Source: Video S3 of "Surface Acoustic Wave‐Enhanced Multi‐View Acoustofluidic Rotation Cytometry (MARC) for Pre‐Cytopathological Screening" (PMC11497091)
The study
The authors build a microchannel device in which two opposing surface acoustic waves trap suspended cells in two lines at pressure nodes, while acoustic streaming applies a torque meant to turn them in place. They use it to image cells from many angles and measure cell and nuclear shape in cancer and normal cell lines.

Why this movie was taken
It is part of the first tests of the device on unstained cells. The cells are IHH, a human hepatocyte line used as the normal counterpart of Huh7 liver cancer cells; the methods describe fixation in paraformaldehyde. Imaging is by transmitted-light microscopy with a 20x objective, with no stain or fluorescent marker, so grey tones are not a specific label. Two cropped panels on black show one cell each: IHH-#1 (left, orange label) and IHH-#2 (right, teal label). Parts of other cells may show at the crop edges, as trapped cells line up end to end. The intended rotation is about the y-axis only. No clock or scale bar is printed; playback speed and drive voltage for this clip are not stated.

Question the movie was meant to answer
What can be seen of an unstained cell's outline and interior as it is turned, and does this depend on the viewing angle?

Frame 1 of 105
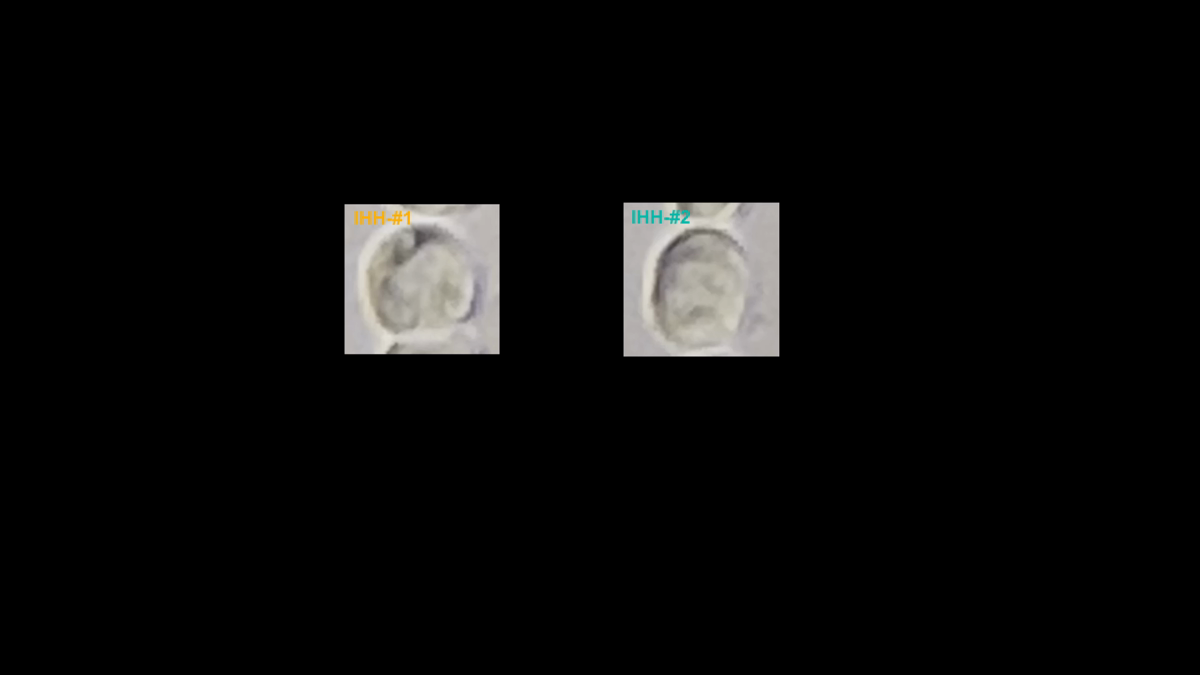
These are two immortalised human hepatocytes, detached from any substrate and, according to the methods, fixed. In general, a detached epithelial cell loses its flat, polygonal form and rounds up as its contractile actin cortex pulls the surface inward; paraformaldehyde then crosslinks the proteins, locking cortex, organelles and nucleus in place. The cells should therefore behave as nearly rigid bodies: sound holds them in line at a pressure node, and streaming should turn them about the y-axis. Changes in outline or interior would then mostly reflect a new viewing angle rather than crawling, blebbing or division. The experiment asks whether one view represents the whole cell.

Here both cells are rounded and sit end to end with neighbours, as expected for trapped cells. Without stain, contrast comes from how membrane, cytoplasm and organelles bend and absorb light. IHH-#1 looks asymmetric, with a dark cleft near its upper margin beside a small pale lobe, and a broad, smoother pale region inside that could be the nucleus, a large vacuole or simply a bulging part of the surface. IHH-#2 is a smoother oval with a dark crescent along one side and a faintly mottled interior, with no clear nuclear boundary. One frame cannot show whether either cell is turning, or whether these differences belong to the cells or to their orientation.

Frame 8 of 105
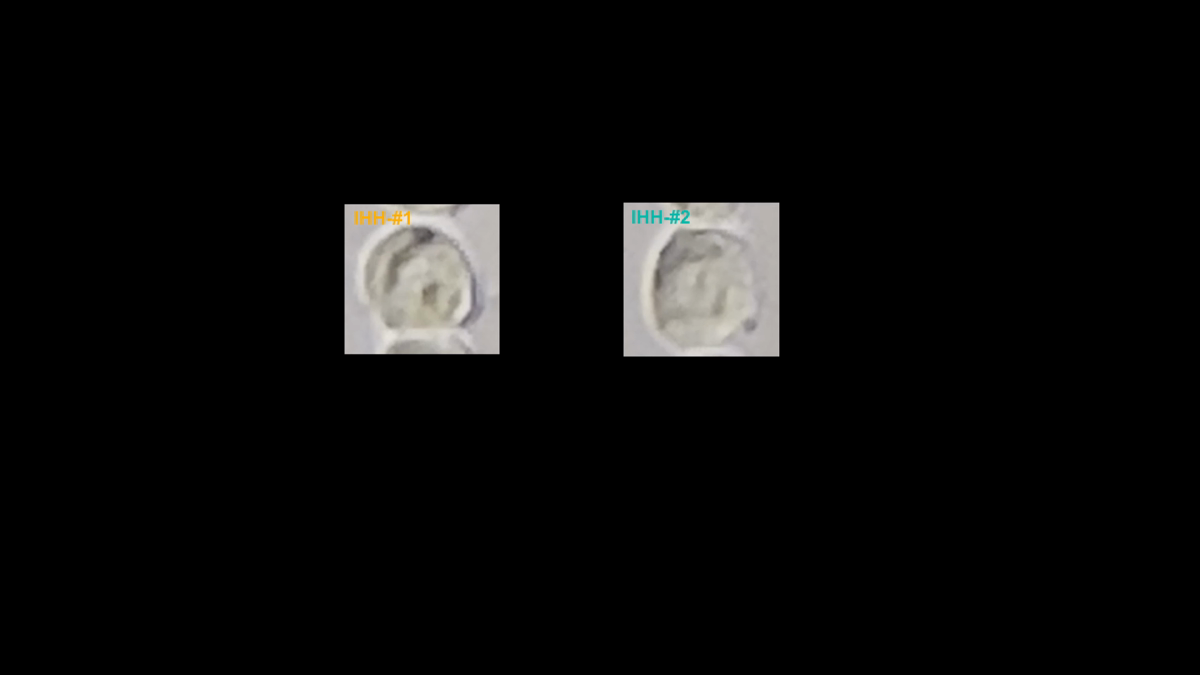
Both hepatocytes are now probably turning in place, bringing different parts of the cell into view. In IHH-#1 a dark spot beside the outer edge moves steadily toward the middle and sharpens, while the cleft lengthens into a curved groove whose lower part moves inward from the opposite flank, opening a pale crescent outside it. Spot and groove thus approach each other, as features on the near and far faces of a see-through cell turning about its line would. One view cannot tell which face carries which, but refocusing would not drive them sideways in opposite directions. The groove makes a surface bulge likelier than a nucleus for the broad pale region, and the spot may be a pit between lobes or a dense granule.

IHH-#2 broadens slightly, its dark crescent spreads into a patch and inner shadows rearrange. A small dark body sharpens at its lower flank, perhaps a bleb or attached debris. Fixation makes active reshaping unlikely, so outline and texture already appear view-dependent.

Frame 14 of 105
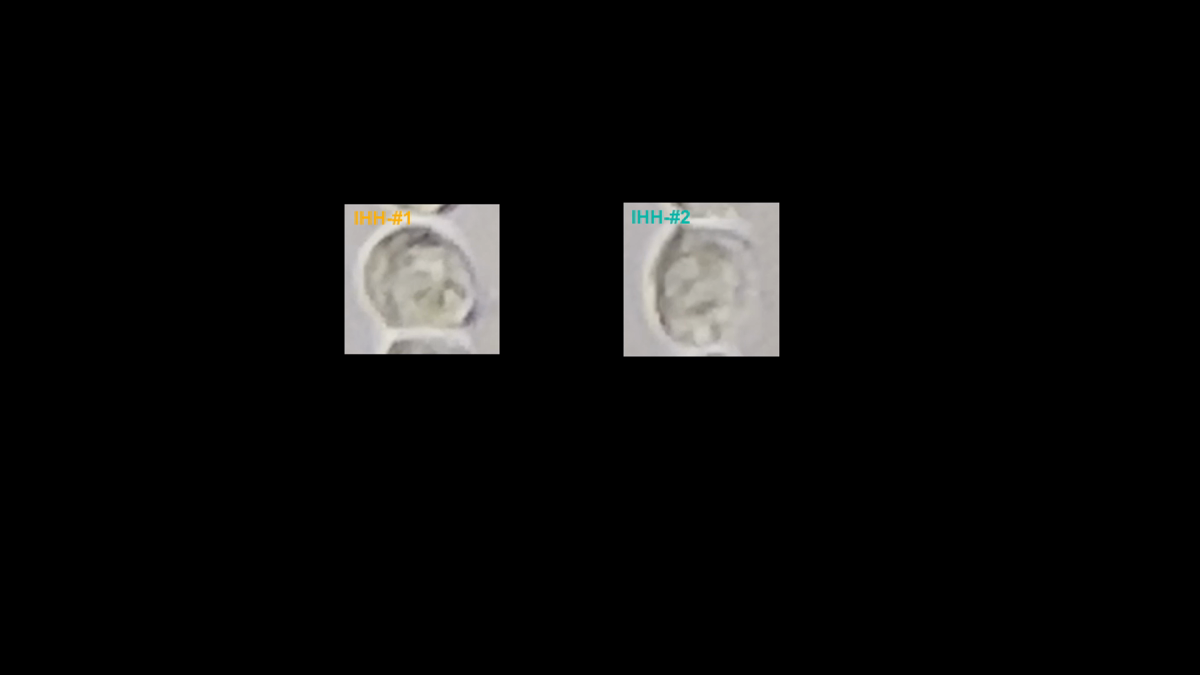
Both hepatocytes probably continue to turn, and their surface relief and interior look different from each new angle. In IHH-#1 the central dark spot spreads into a forked shadow, then breaks into patches around a bright point: one creeps on across the face, the other slides back toward the flank where the spot first appeared. A dense granule should stay compact, so this favours a crevice between lobes, or two features on opposite faces passing each other. The long groove fades while its inner edge keeps moving toward the middle, and the crescent lobe blends into a rounder outline.

In IHH-#2 the dark patch shrinks back to one edge, while the opposite margin turns pale and ragged and the cell looks narrower. The small flank body blurs and moves inward until only a faint dark patch low on the cell marks it, as expected if it turns with the surface across the face. Coarse pale mounds now fill the interior; they could be surface lobes or vacuoles, and neither cell shows a definite nucleus. Focus changes alone could explain some of this, but not the opposed sideways shifts.

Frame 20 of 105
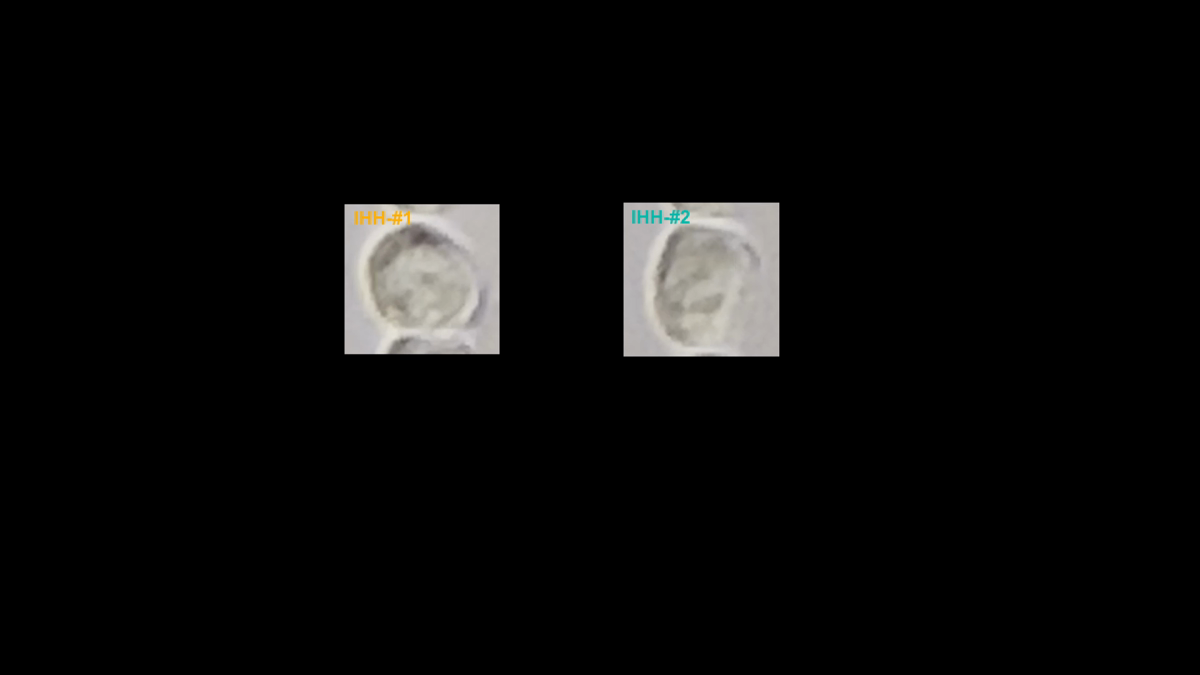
Both hepatocytes probably keep turning, and IHH-#2 now gives the clearer evidence: its outline changes with the view. A thin, curved lobe at its upper flank, faint before, gradually stands out in profile, while the flank below stays recessed, so the oval becomes lopsided. If fixation holds the cell rigid, this is an existing lobe or fold coming into silhouette rather than a new bleb. The interior mounds now appear as oblique pale ridges separated by dark furrows, which weakens the reading of round vacuoles and favours surface folds. Low on the cell, faint shading moves on toward the flank opposite the one where the small body was last seen outside, so that body is probably being carried across.

In IHH-#1 one limb of the forked crevice fades at the flank, and a central shadow drifts slowly the same way, while neighbouring patches sharpen and fade too quickly to follow. A dark shoulder broadens along the upper margin, framing a smoother, rounded pale area. This could be another bulge or the nucleus; without a nuclear stain, the boundary alone cannot decide.

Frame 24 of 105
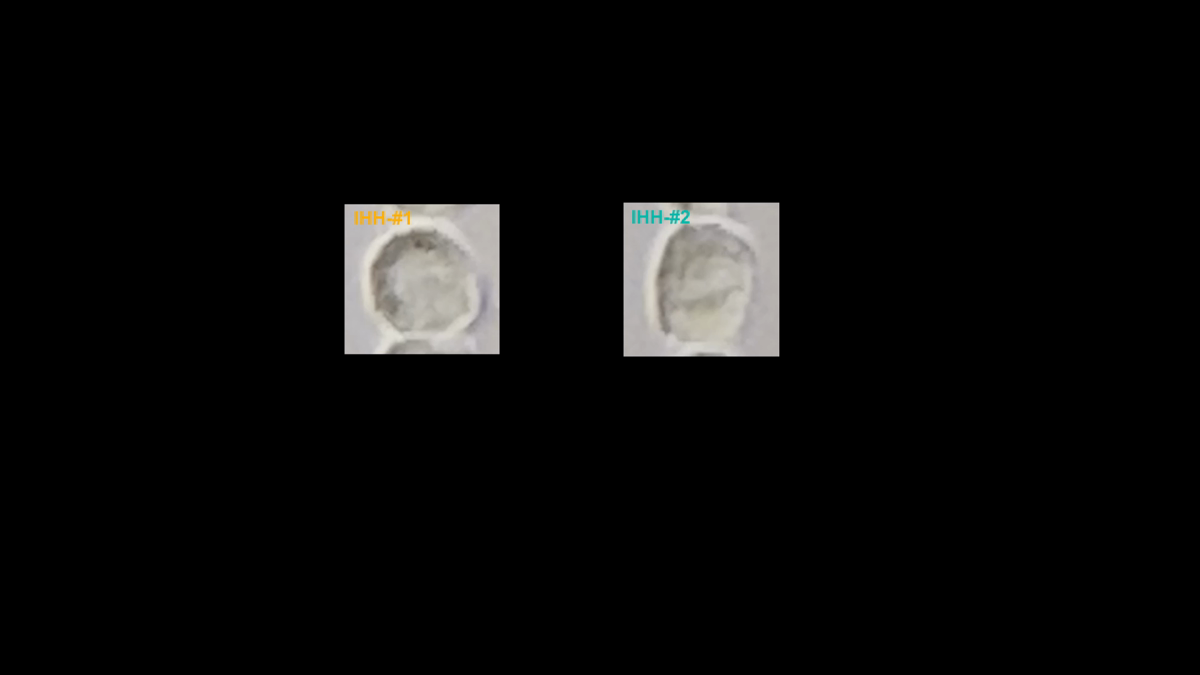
Both hepatocytes probably keep turning, and IHH-#2 again shows how much its outline depends on the view. The pale gap between its upper lobe and the cell body closes, and the recessed flank below fills out, so the lopsided oval becomes a blunter, thimble-like shape. A lobe swinging round to overlap the body would do this without any retraction, which fixation should prevent. The furrow across its middle now runs as a thin line to that flank, separating a shaded upper part from a pale lower end; this supports a surface fold.

In IHH-#1 the dark patch at the upper margin flattens, then splits into two small spots, while shading along the side joins it into a crescent around a smoother pale area. Organelle-rich cytoplasm around an off-centre nucleus could look like this, but so could a smooth bulge beside a fold. IHH-#2 is also darkest along the same side, so uneven lighting probably deepens both crescents. The last sharpening is abrupt, so focus or compression may contribute; no feature moves far enough here to measure rotation.

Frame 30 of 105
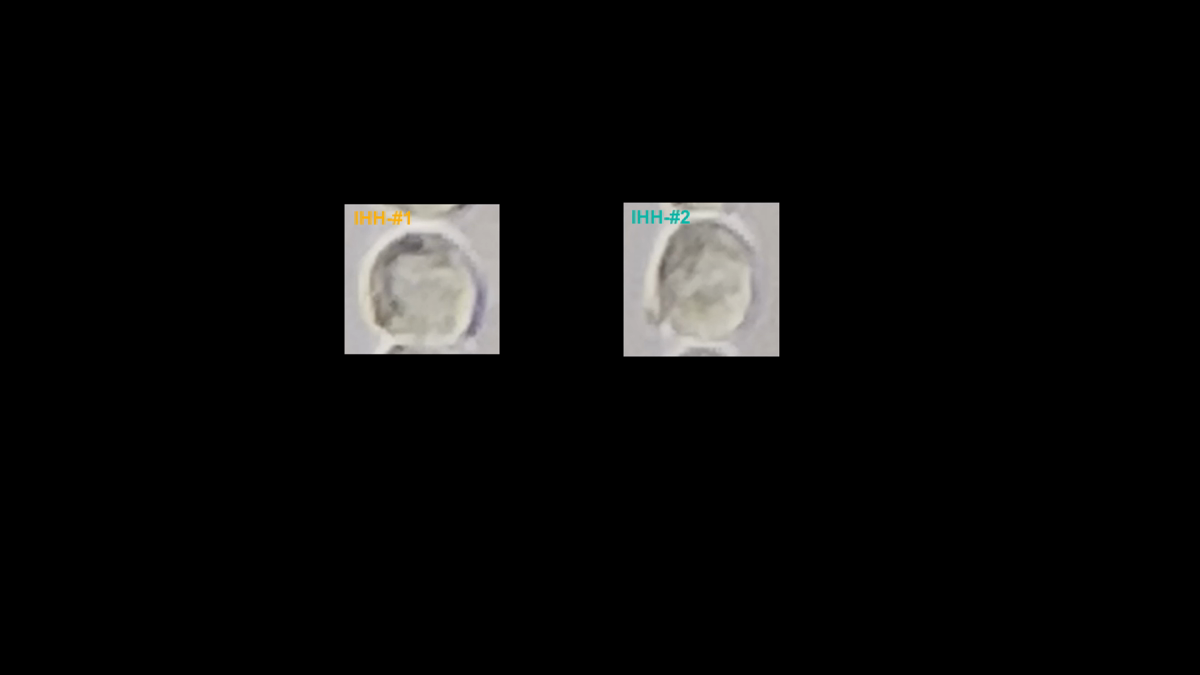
The hepatocytes probably keep turning, and the clearest new view is along one flank of IHH-#2. Its dark, straight edge first breaks up, then its lower end tapers into a thin tongue with a small tip, set off from the body by a pale notch. The shading that crossed the lower face after frame 10 runs into this place, so the tongue is probably the small body from the opposite flank, or the fold that carries it, arriving in profile. That fits something attached to the cell better than a new protrusion or a passing particle, though the shading was faint in mid-cell. Shading from the edge spreads inward over the upper part, and the furrow loses its link to the opposite flank and breaks into soft patches, as expected if a fold is seen more face-on.

In IHH-#1 the spots at the upper margin merge into one compact patch, while a paler strip opens between the crescent and the outer edge. The crescent now looks like an inner boundary set back from the surface. That fits cytoplasm around an off-centre nucleus slightly better, but a shifted fold remains possible. Its lower patch barely moves, so refocusing could contribute.

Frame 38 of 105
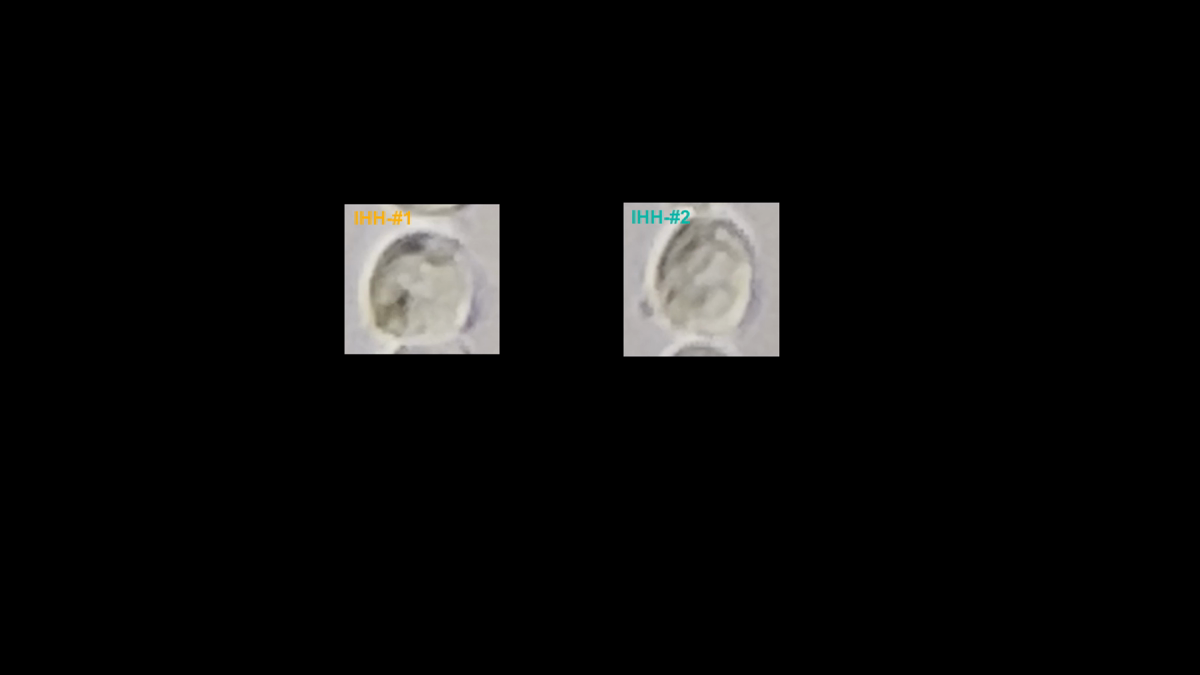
IHH-#1 now gives its best evidence of turning since the early frames: a dark patch at its lower flank moves steadily inward, enlarging and darkening, while the patch near the upper pole stays almost in place. Rotation about an axis along the cell line would do this, because material near a pole travels little and material nearer the equator travels far. Refocusing alone explains the inward shift poorly. The crescent breaks up as its lower part moves, so it was probably not one continuous rim around a nucleus; dense cytoplasm or a fold swinging into view fits better. The smoother pale area remains unidentified.

In IHH-#2 the thin tongue loses its link to the body, leaving a small rounded body just outside the flank. It stays close to the cell at the same level, as a bleb or stuck debris on a hidden connection would. The outline narrows toward its upper end as curved ridges and furrows sharpen, probably surface folds presented at a new angle or focus.

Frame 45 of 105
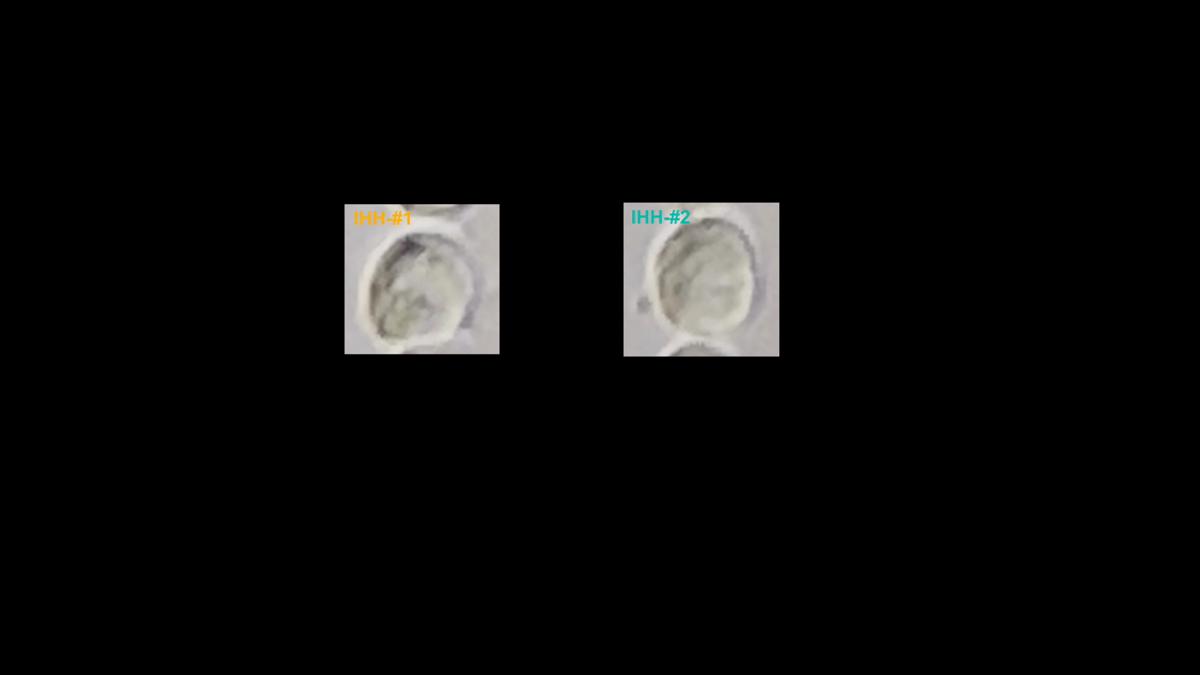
IHH-#1 probably keeps turning, bringing the dark structure from its lower flank onto the face of the cell. The patch first separates from the margin as a teardrop and drifts inward, then rapidly breaks into a net of faint shadows. A compact granule should not come apart this way, so a crevice or fold seen face-on fits better. Behind it, a new dark band builds along the flank, and the lower outline becomes obliquely cut. The early spot also broke up in mid-face, but it drifted in the opposite direction. This could therefore be the same crevice about half a turn later, on the other face, or a second, similar fold.

IHH-#2 loses its ridges and the pale spot near its upper margin, and becomes a broader, smoother oval with shading along one side. The small body outside its flank hardly moves meanwhile. That does not argue against attachment: at the flank, a turning surface moves mainly toward or away from the viewer, so a bleb fixed there would also seem to pause. Neither nucleus is identifiable.

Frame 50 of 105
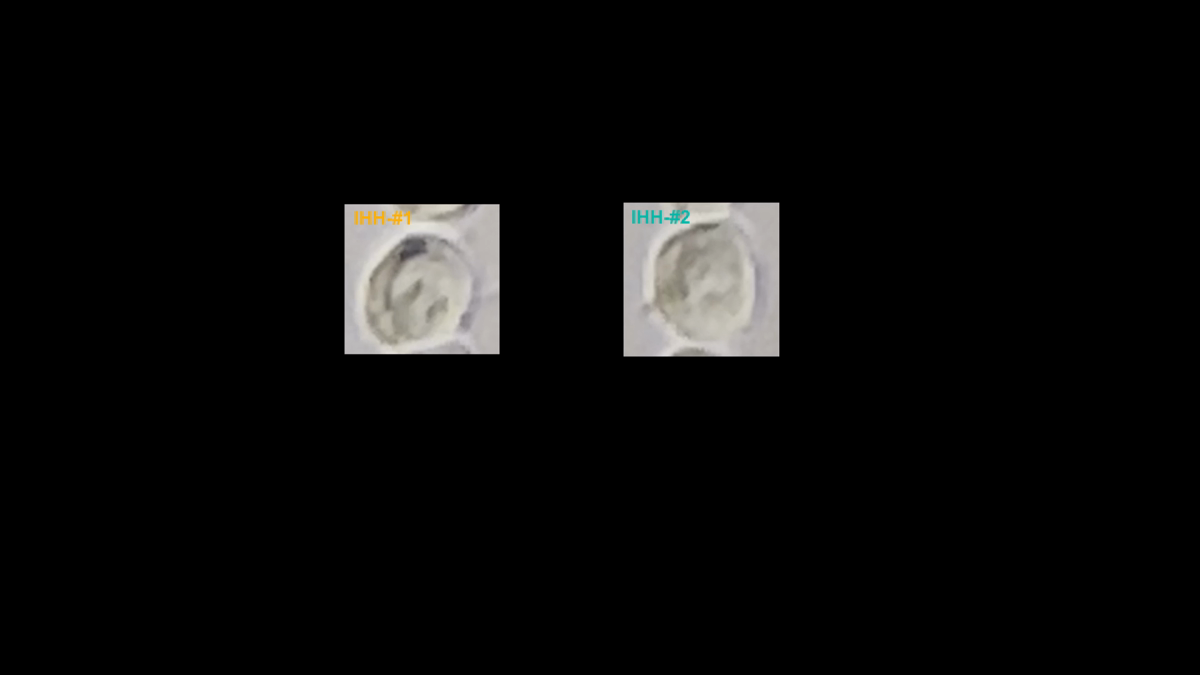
IHH-#1 probably turns further, carrying material from its flank across the face of the cell. The dark flank band leaves the margin, and two patches on the face sharpen and drift toward the opposite side, while the patch near the upper pole darkens but hardly moves. This repeats the earlier difference between pole and equator and supports rotation about the cell line. The oblique lower outline also fills out, as expected if a recess turns out of profile.

A curved inner boundary now surrounds much of a smooth oval area, with a paler strip outside it. This revives the off-centre nucleus reading, and the two patches could even be nucleoli. However, one patch runs into a shaded wedge reaching the flank, which fits a surface fold better.

In IHH-#2 flank shading spreads inward, leaving a paler strip, and the upper margin sharpens into a thin crescent. The outside body fades and moves closer to the flank, as expected if the turning surface now carries it back over the cell; this favours a body attached to the surface over loose debris.

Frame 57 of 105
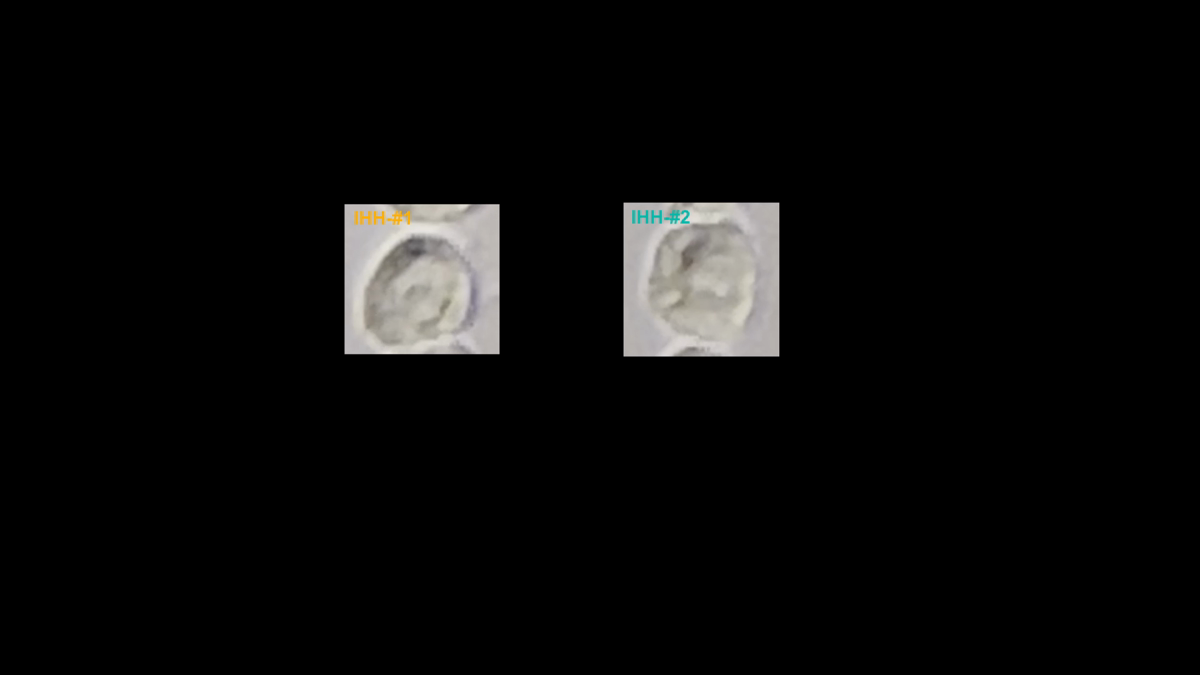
IHH-#1 probably keeps turning in the same direction, carrying its relief across the face toward the far flank. The lower of its two patches shifts that way and stretches into a thin, curved line just inside the margin, as a crevice would when seen more edge-on. The central patch breaks up and leaves only a soft arc. Compact nucleoli should not do this, so that reading weakens. The inner boundary also dissolves quickly, while shading near the upper pole spreads down the flank. A smooth area persists, so an off-centre nucleus remains possible but unproven.

IHH-#2 changes little at first, then shows a different face, with one sudden step that owes something to video compression. Pale, rounded compartments appear along one flank, which bulges outward, and a dark cleft sharpens beside them. In a fixed cell, surface lobes turning into view explain this best, though vacuoles and refocusing remain possible. The small outside body reaches this flank and merges with it just before the bulge; a dark and pale streak then moves inward from the same place. The body has probably been carried over the cell with the surface rather than drifting off.

